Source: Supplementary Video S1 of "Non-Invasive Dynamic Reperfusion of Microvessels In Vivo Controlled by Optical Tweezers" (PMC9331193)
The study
The authors image small blood vessels under the skin of the ear (pinna) of living, anaesthetised Kunming mice, and test whether an infrared (1064 nm) optical trap placed at a vessel branch affects how red blood cells pass through it.

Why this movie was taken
From the file order and the text, it is the recording with the laser off, before the trap is turned on; no label in the frames shown confirms this. The site is a branching microvessel about 40 µm below the skin surface, where one vessel (Branch I) meets two others (Branches II and III). It is a single greyscale transmitted-light view with no fluorescent marker, taken with a 60x water-immersion objective and a camera at 20 frames per second. The printed clock runs from 00:00 to about 03:54; it is probably seconds and hundredths, since the paper tracks cells over 4 s. Scale bar 5 µm.

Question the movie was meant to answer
How do red blood cells move through this junction, and how are they shared between the branches, when no trap is acting?

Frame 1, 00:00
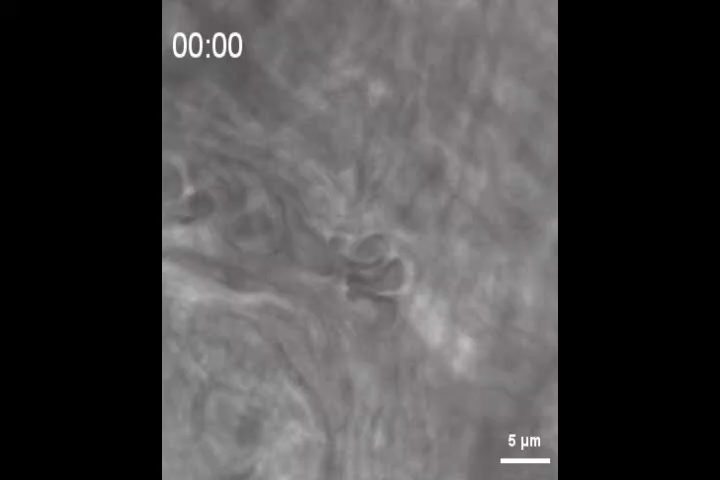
This is a capillary-scale junction in the dermis of the mouse ear, where plasma and red blood cells pass between one vessel and two others through thin endothelial tubes. Mouse red cells are discs about 6 µm across, with no nucleus and a spectrin-supported membrane that lets them fold through channels narrower than themselves. At a diverging junction, cells usually favour the faster branch, so haematocrit can differ between daughters; where streams converge, cells instead have to merge and may jostle. A single frame cannot tell which case applies here. The experiment asks how cells take their turns and divide among the branches when, as far as the file order indicates, no optical force acts.

At this moment red cells occupy the junction itself. Two or three lie closely stacked, their outlines visible because they refract and absorb light differently from plasma. One is drawn out from a rounded end into a narrow tail and another is curved, so they are probably being deformed by flow, the walls or each other, although tilted discs could look similar. More rounded profiles, probably also red cells, lie in the vessel to the left. Whether the junction cluster is flowing, paused or lodged needs later frames.

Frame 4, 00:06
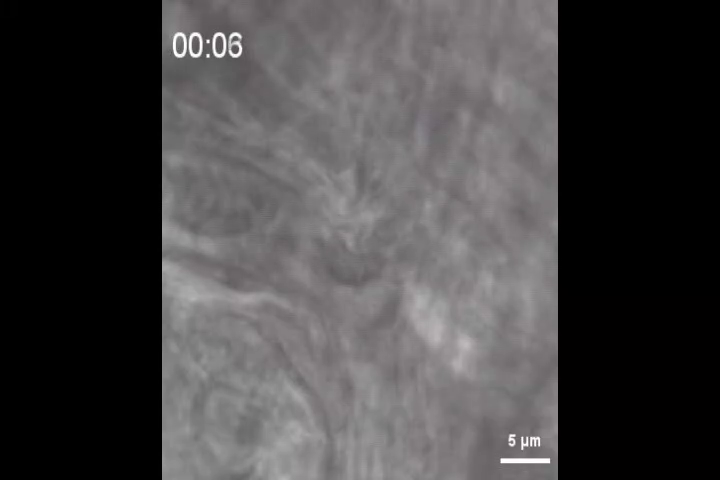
The red cells at the junction are loosening rather than clearing: over 0.1 s the tight stack stays in the mouth but loses its order. (The clock steps by three at 20 frames per second, so it counts sixtieths of a second.) The lowest dark cell stands along the wall opposite the inflow, at the lower entrance, and shifts only about 1 µm. In the left vessel the rounded cells close up into a bunch whose front advances about 1.4 µm from 00:03 to 00:06 (near 27 µm/s), so that vessel is probably delivering cells. Far down the lower branch a small profile slips out of view, a hint that fluid may leave that way.

A smooth crescent about 7 µm wide now curves beneath the pointed tissue between the vessels. The long cell that lay just upstream at 00:00 slides in under this apex and makes its near limb, so the crescent is probably that cell overlapping the stack. A single cell bent around the apex could look similar. Which branch each cell will take cannot be read yet.

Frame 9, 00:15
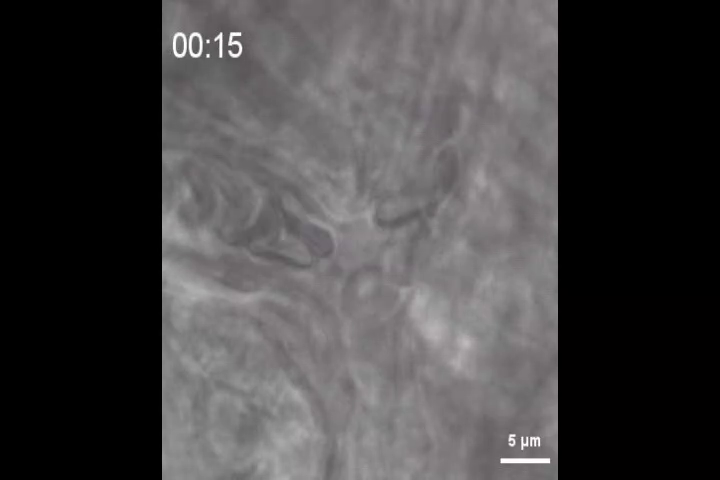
The junction now looks like a diverging one: the left vessel brings cells in, and those already in the mouth are drawn into the vessel climbing to the upper right. In the left vessel, a red cell's rounded end advances about 2 µm into the mouth between 00:12 and 00:15 (near 35 µm/s), with others packed close behind. Across the junction, the dark cell that stood along the far wall at 00:06 climbs that wall by about 5 µm in 0.15 s, and a slender cell ahead of it moves deeper into the upper-right branch. A cell-poor plasma gap separates the arriving cells from the departing ones.

A ring-like profile about 6 µm across, probably a disc seen nearly face-on, has moved to the entrance of the lower branch but has not gone in. Well down that branch a small faint profile seems to slip farther down, so the branch may be a weaker outlet. The cells that formed the crescent cannot be matched one by one to those now visible. These displacements support the direction of flow but do not give a branch ratio.

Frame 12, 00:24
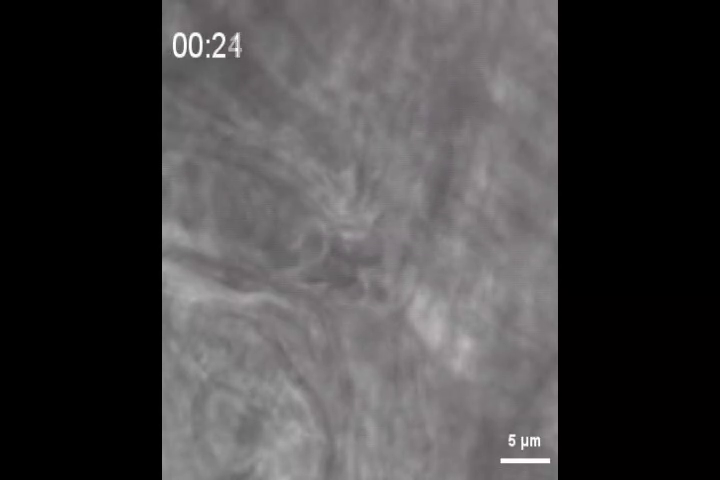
A small convoy of red cells is entering the junction from the left vessel, and the cells ahead of it leave by the upper-right branch. The convoy's leading rounded end moves another 3 µm into the mouth by 00:18, with the cell drawn out behind it. By 00:21 one cell lies beneath the branch apex and another, round-fronted, lies along the lower wall, and by 00:24 several cells overlap where the plasma gap had been.

The dark slender cell on the far wall climbs about 7 µm in 0.15 s (roughly 50 µm/s) and is the dark streak now inside the upper-right branch. The face-on disc at the lower entrance does not descend: by 00:21 a J-shaped profile stands in its place, its bulb at the lower entrance and its limb pointing up the far wall, and by 00:24 the limb reaches the upper-right mouth. It is probably the same disc, folded as the stream into the outlet draws its far edge ahead. Entering cells advance little from 00:21 to 00:24, so they may be crowding where they must deform and turn. No cell goes below the entrance of the lower branch in this interval.

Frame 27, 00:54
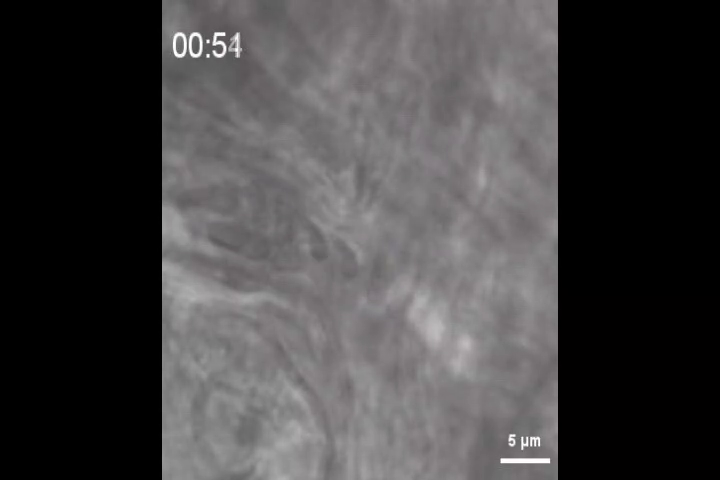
The junction clears one group of red cells into the upper-right branch and takes in another from the left vessel, so crowding here is transient, not a plug. Cells stay packed beneath the apex through 00:33, folded against each other, and pale, overlapping cells still fill the mouth at 00:42 to 00:48. Plasma opens there only by about 00:54. A dark cell at the left vessel's exit at 00:42 moves about 4 µm by 00:48 (roughly 40 µm/s) and has left that spot by 00:54. Two small comma-shaped cells now line up under the apex with a dense train behind them, probably bent by wall shear and squeezing at the entry.

The upper-right branch is an outlet. A continuous train of cells fills it from 00:30, and the tail of that train draws away from the junction between 00:45 and 00:54 at about 50–75 µm/s. The rounded profiles at its mouth from 00:36 to 00:42 belong to this departing train. None of these cells passes below the entrance of the lower branch.

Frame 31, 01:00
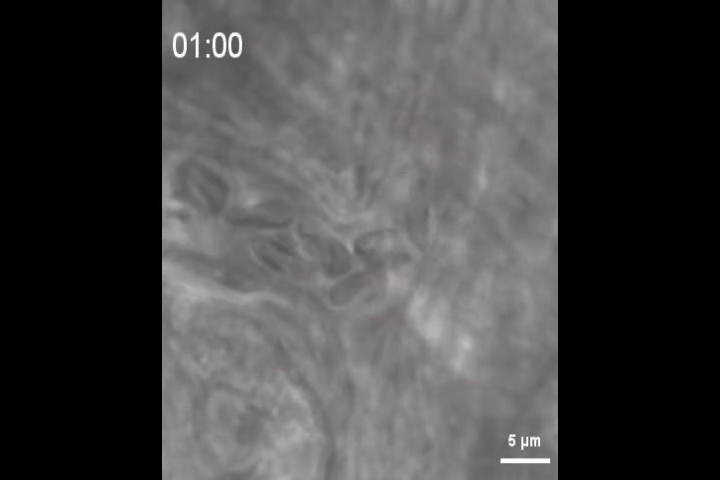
The junction now turns the head of the red-cell train into the upper-right branch while cells behind it crowd beneath the apex. The leading comma-shaped cell from 00:54 probably slides past the apex, turns upward by 00:57 and stands as a slender profile in the upper-right mouth at 01:00. This again marks that branch as an outlet. Behind it, a folded cell lies under the apex pointing the same way, while a blunt, rod-like one sits lower, at the entrance to the downward branch; neither has committed. Successive cells can probably take different paths because each enters on a slightly different streamline and is nudged by its neighbours.

More cells follow from upstream, some showing parallel dark lines that suggest folded membranes or overlapping tilted discs. One of these travels along the lower wall.

The lead cell's path of roughly 9 µm in 0.1 s gives about 90 µm/s, if its identity is right.

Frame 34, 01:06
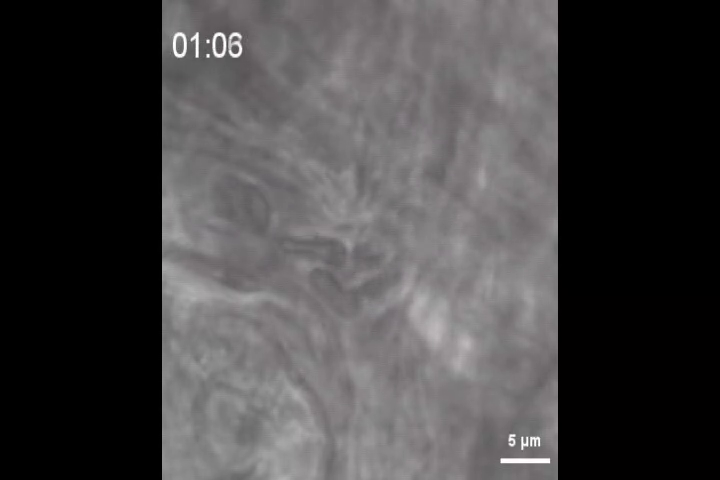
The junction keeps passing red cells from the left vessel into the upper-right branch. The slender cell at that branch's mouth at 01:00 probably climbs about 5 µm by 01:03, then remains only as a streak farther up. The folded cell beneath the apex does not follow at once: at 01:06 it is still in the mouth, curled into a compact ring-like profile.

Upstream, a broad, rounded cell advances about 4 µm in 0.1 s (roughly 40 µm/s). The slender cell covers its distance about twice as fast, perhaps because the outlet is narrower or the two cells ride different streamlines. Between them, a cell with parallel dark edges and a rounded head now reaches the apex, probably a disc folded or seen edge-on while squeezing in.

The rod-like cell shifts only about 2 µm across the lower entrance, toward the far wall and slightly upward, and has not descended. A second blunt cell has come in along the lower wall and now meets it in a V. Slower flow there may let cells linger, but no exit downward is visible yet.

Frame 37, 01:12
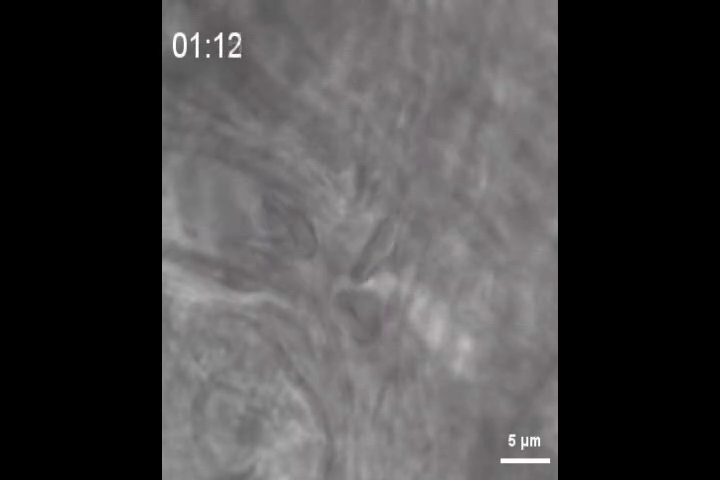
The junction now sends neighbouring red cells different ways. The cell with parallel dark edges slides beneath the apex, turns the corner and stands as a slender profile in the upper-right mouth, travelling roughly 7 µm in 0.1 s (about 70 µm/s). It is probably a folded or edge-on disc pivoting as one side rounds the apex. The rod-like cell, the far limb of the V at 01:06, also goes up: it moves about 6 µm along the far wall and now stands beside the slender cell at the outlet.

The other limb of the V, the blunt cell that came in along the lower wall, takes the opposite course. It moves about 3 µm into the lower entrance and broadens into a notched, heart-like shape, with plasma opening between it and the two departing cells. This is the clearest downward movement so far, though its exit is still unseen.

Two cells that touched have thus parted, probably because they lay on either side of the dividing streamline. The slower downward movement, near 33 µm/s, suggests a weaker lower stream. Upstream, the broad cell advances about 5 µm and becomes more oblique, probably tilting or narrowing as it enters the junction next.

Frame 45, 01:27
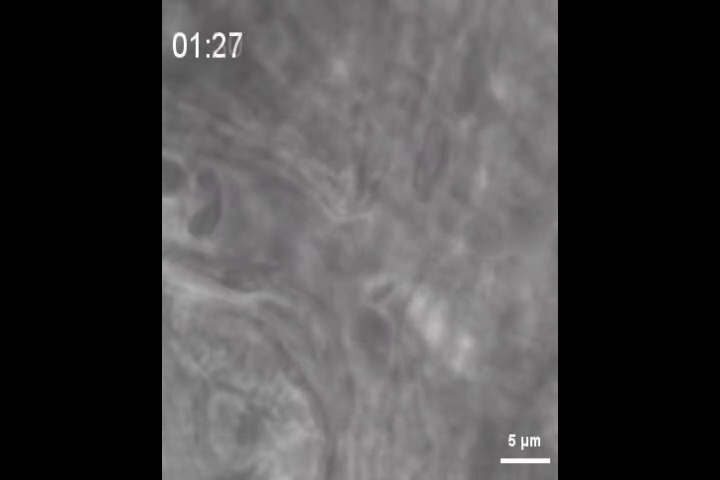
The upper-right branch is now carrying red cells away quickly, which makes it a secure outlet, while the lower branch barely moves its one. The broad cell from upstream reaches the apex by 01:18 as a squat, folded profile, then turns into the upper-right mouth as a curved, slender one at 01:21. At 01:27 it is probably the 8 µm-long cell about 10 µm farther up, with the previous slender cell ahead of it as a darker streak. Both moved roughly 100 µm/s, probably narrowed as the channel and shear align them with flow.

The heart-shaped cell at the lower entrance rounds into an oval but shifts only about 2 µm in 0.25 s, near 8 µm/s. Low flow in that branch, or wall contact at its entrance, could explain this; it has still not exited, so the splitting remains incomplete.

Plasma now fills most of the mouth, and two new cells appear far upstream in the left vessel, so delivery is intermittent, in bunches.

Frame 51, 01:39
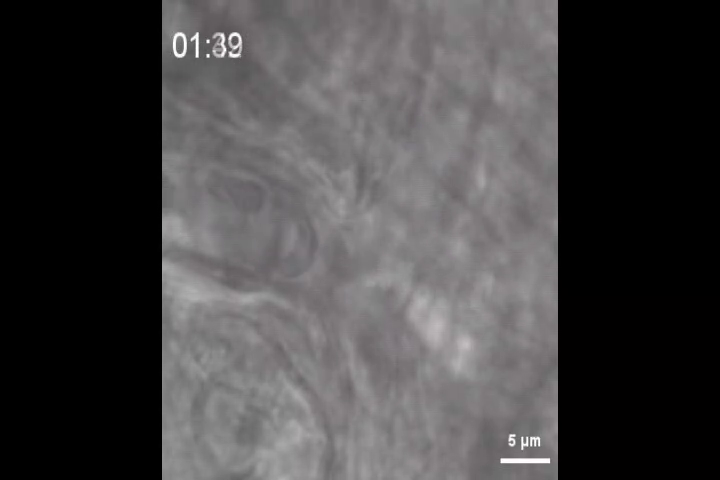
The left vessel delivers its next two red cells, and the leader is reshaped by flow before it reaches the apex. Its front advances about 9–10 µm in 0.2 s (roughly 45 µm/s), close to earlier upstream cells and about half the speed seen in the upper-right outlet. By 01:36 this bean-shaped cell is a bowed sheet about 8 µm across the vessel, convex downstream, probably because faster central plasma pushes its middle ahead of its rim, as in the parachute shapes known from capillaries. A disc turning edge-on could look similar. The doubled crescent at 01:39 comes from blended video frames.

The follower travels obliquely along the upper wall at about 40 µm/s, lengthening rather than bowing, probably because shear is stronger there.

The previous cells leave up the upper-right branch by 01:33. The oval cell keeps descending the lower branch: it moves about 3 µm in 0.2 s (near 14 µm/s), faster than at the entrance, and narrows and pales as it goes. The lower branch is therefore an outlet too, with slow flow. A small dark profile hovers at its entrance behind the oval, perhaps near the point where the streams part.

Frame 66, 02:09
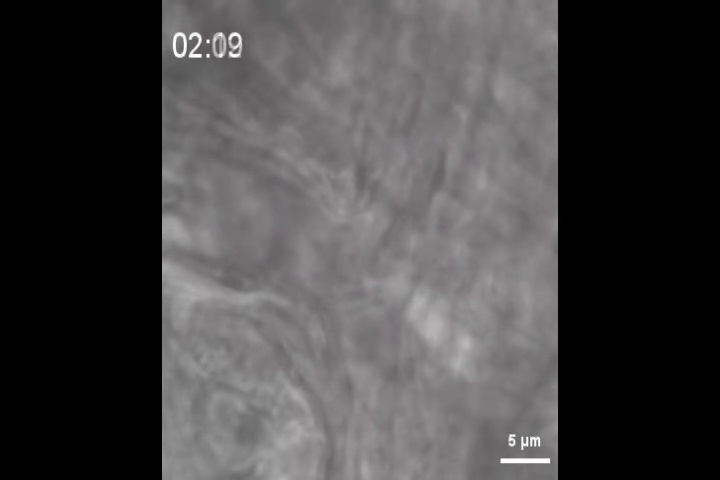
The junction passes a short convoy of red cells in single file up the upper-right branch, while the one cell that went down completes its descent. The bowed cell from 01:39 moves about 5 µm to below the apex by 01:45, where it is a single curved, sausage-like profile, and is probably the faint streak in the outlet at 01:51. Its follower reaches the apex next and becomes the slender cell in the outlet by 02:00, covering about 8 µm in 0.1 s (80 µm/s). Two more cells then bend nose to tail beneath the apex. By 02:09 they leave streaks in the outlet, and the mouth holds plasma and a faint striated profile. The rear cells conform to the turn without blocking it, as expected of a flexible membrane skeleton.

The oval cell moves about 7 µm farther down the lower branch from 01:39 to 02:00 (near 19 µm/s) and is the rounded cell seen there at 02:00. By 02:09 it is passing out of view. Its whole passage from the entrance took about 0.9 s, against about 0.1–0.2 s for cells to clear the mouth upward. Since 00:54 about nine cells have gone up for this one going down, so the split is strongly uneven, probably reflecting faster flow upward.

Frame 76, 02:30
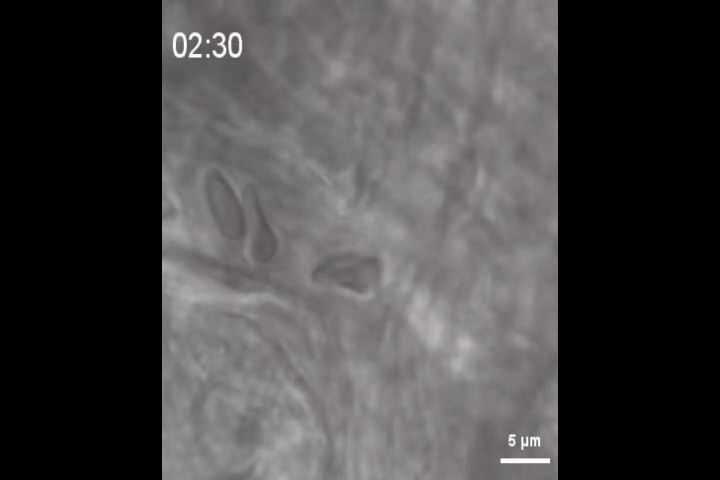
The last of the convoy clears the upper-right branch by about 02:21, and the left vessel sends in another bunch of red cells. The leader tests how flow reshapes a cell in transit: it enters at 02:15 as a short, bean-like profile, stretches along the lower wall by 02:24, and reaches the mouth at 02:30 compact and creased, probably a disc folding as the stream begins to turn. Its front covers roughly 17 µm in 0.25 s, near 70 µm/s, faster than earlier upstream cells, perhaps because little lies ahead of it. It has not yet chosen a branch.

Two followers travel side by side at about 50 µm/s, both slanted across the vessel: an 8 µm oval and a teardrop with its bulb toward the lower wall. They are probably tilted discs, the teardrop drawn out by shear.

The faint striated profile, about 4 µm long, moves some 3–4 µm into the lower entrance from 02:12 to 02:30 (near 12 µm/s) and swings from lying across the branch to lying along it. It is probably a small body, such as a platelet (1–3 µm, PMC10179473), or a red cell seen edge-on, held near the point where the streams part and then aligned by the slow downward flow.

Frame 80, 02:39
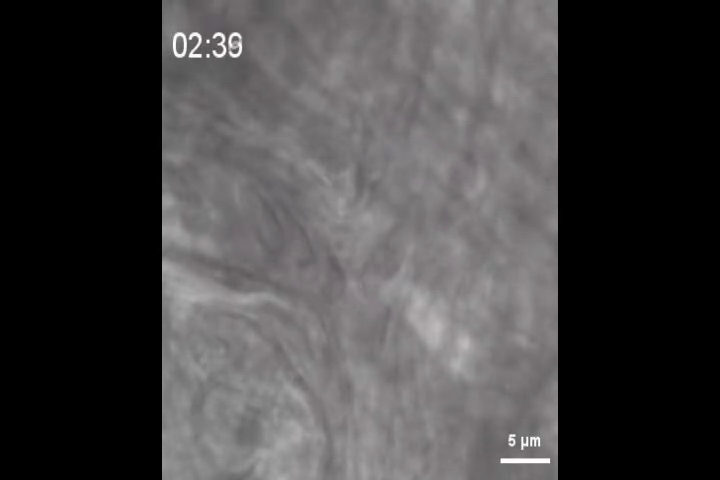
The lead red cell pivots into the upper-right branch while its two followers close on the apex. By 02:33 its front swings upward and a short tail trails toward the lower entrance. By 02:36 it is a slender, oblique profile, probably a disc turning edge-on or folding as the outlet stream draws its front ahead. It moves only about 2 µm per 0.05 s (roughly 40 µm/s), slower than its approach, perhaps because flow weakens where the streams part. By 02:39 only a faint trace remains at the mouth, so its exit is likely but unresolved.

The followers keep their spacing and slant, advancing 7–8 µm in 0.15 s (about 50 µm/s) and narrowing into hairpin-like profiles, probably by shear or further tilting. One outline at 02:39 is a carry-over from 02:36, not another cell.

The thin profile in the lower entrance now lies along that branch and shifts by less than 1 µm. Its earlier swing shows that it is carried by the fluid rather than part of the wall, so flow there is very slow. No red cell visibly enters the lower branch.

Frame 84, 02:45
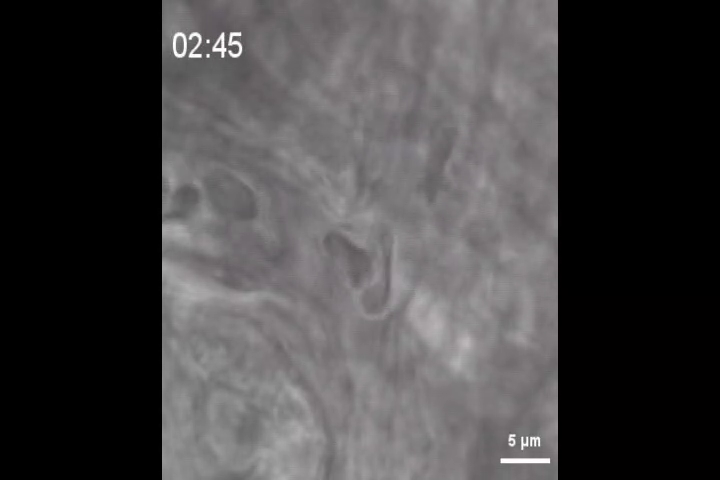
The junction sends its lead red cell up the upper-right branch while a follower deforms where the streams part. The leader, only a faint trace at 02:39, is probably the dark oval that reappears inside that outlet, stretches lengthwise, and lies well up the branch by 02:45. It covers about 6 µm in roughly 0.1 s (about 60 µm/s), so its exit now looks secure.

The first follower passes beneath the apex as a bent, two-lobed profile by 02:42. By 02:45 it is a J, its thin limb reaching upward and its rounded end lagging toward the lower entrance. The outlet stream is probably drawing out one part while slower fluid holds the other, though a tilted, folded disc could look similar. It leans upward but has not left.

The second follower, compact and creased, trails closely at a similar 50–55 µm/s, so the slanted pair has fallen into single file. At least two more rounded cells arrive upstream, and none visibly descends.

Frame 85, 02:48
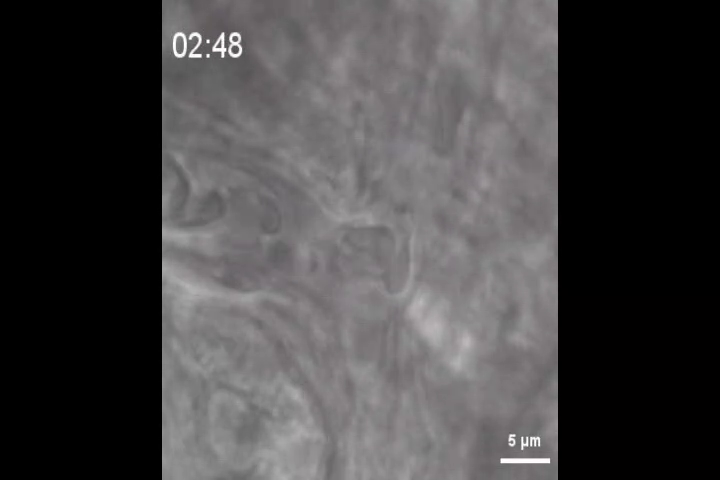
The first follower is now committing to the upper-right branch. The rounded end of its J, which had lagged toward the lower entrance, moves about 3 µm up and across the mouth in 0.05 s (roughly 65 µm/s), and its outline shortens and straightens. The outlet stream has probably pulled the lagging part free of the slower fluid where the streams part, so the J looks like a brief stretch rather than a cell caught between branches.

The second follower advances about 2.5 µm (50 µm/s) and changes from a creased wedge to a squared hook, one edge lying along the apex and the other bending down beside the J. It is probably folding around the corner, although the two cells may overlap and share part of that outline.

The leader, now faint, has climbed another 5 µm (about 100 µm/s), again faster in the outlet than at the turn. Upstream cells approach at about 50 µm/s, with another curved cell behind them, and none visibly descends.

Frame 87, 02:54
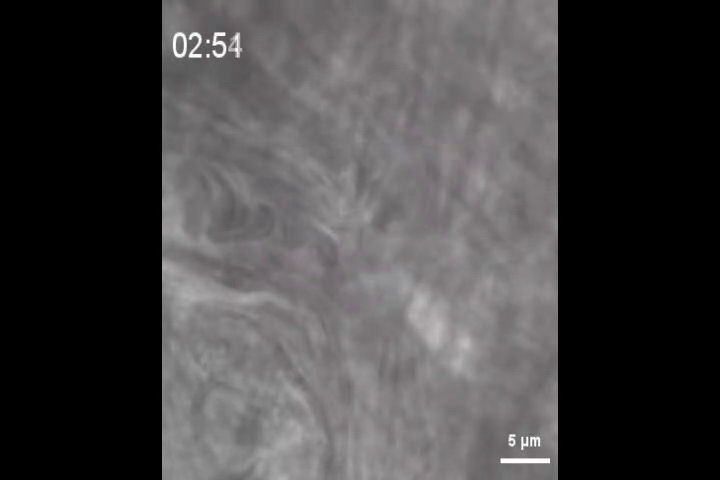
The junction hands its pair of followers to the upper-right branch while the left vessel brings up the next cells. The J-shaped cell is gone from the mouth within 0.05 s, leaving only faint streaks in the outlet, so it probably left upward, though that step was not resolved. The hooked second follower becomes a small ring-like profile beneath the apex at 02:51, and is probably the dark spot just inside the outlet by 02:54, about 2.5 µm farther on (roughly 50 µm/s). The hook thus looks like a brief fold at the corner.

A hooked edge now nearing the apex is probably the oval from upstream, having moved about 7 µm in 0.1 s. Behind it, a rounded cell advances about 5 µm (50 µm/s), and the curved cell behind closes up on it until their outlines merge, probably by overlap or contact, although frame blending could add to this. A third cell follows.

A faint cell has meanwhile slid along the lower wall, ahead of the hooked edge, and reaches the lower entrance at 02:54 without yet choosing a branch. Farther down, the thin profile slips about 2 µm deeper in 0.1 s, so the lower branch still carries fluid slowly away.

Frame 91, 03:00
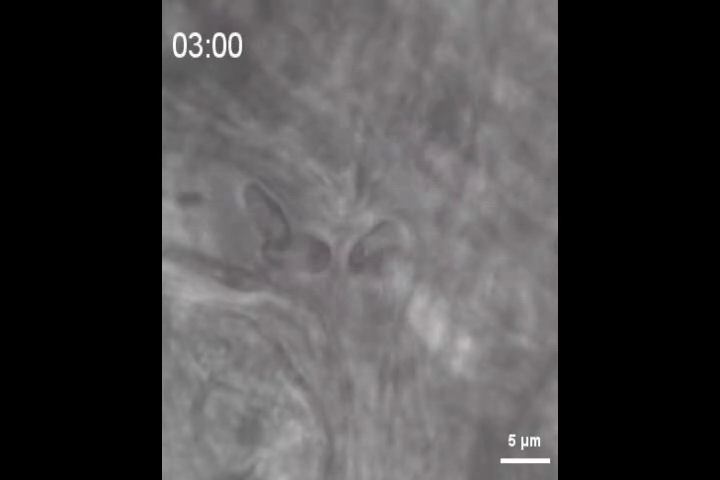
The leading red cell of the new group bends around the apex and begins turning into the upper-right branch. The hooked edge from 02:54 becomes a two-lobed profile about 6 µm wide by 02:57, then an arch at 03:00, one limb reaching into the outlet mouth. Its front moves about 3 µm in the last 0.05 s (60 µm/s). The cell is probably folding as its leading part enters the faster outlet stream, much like the earlier J, though tilt could contribute.

The faint cell from the lower wall curls into a U at the lower entrance by 02:57. At 03:00 it is probably the rounded body hanging below the arch, so the two cells now lie one above the other across the mouth.

The rounded cell follows at about 70 µm/s, separated by about 2 µm of plasma. It is now distinguishable from the oblique, 7 µm-long cell behind it, so their merged outlines at 02:54 were more likely overlap or passing contact than lasting adhesion.

The dark spot leaves the outlet mouth. The diffuse shadow farther up at 03:00 is better matched to the earlier streak of the J-shaped cell, about 6–7 µm behind (roughly 65 µm/s). No cell visibly descends beyond the lower entrance.

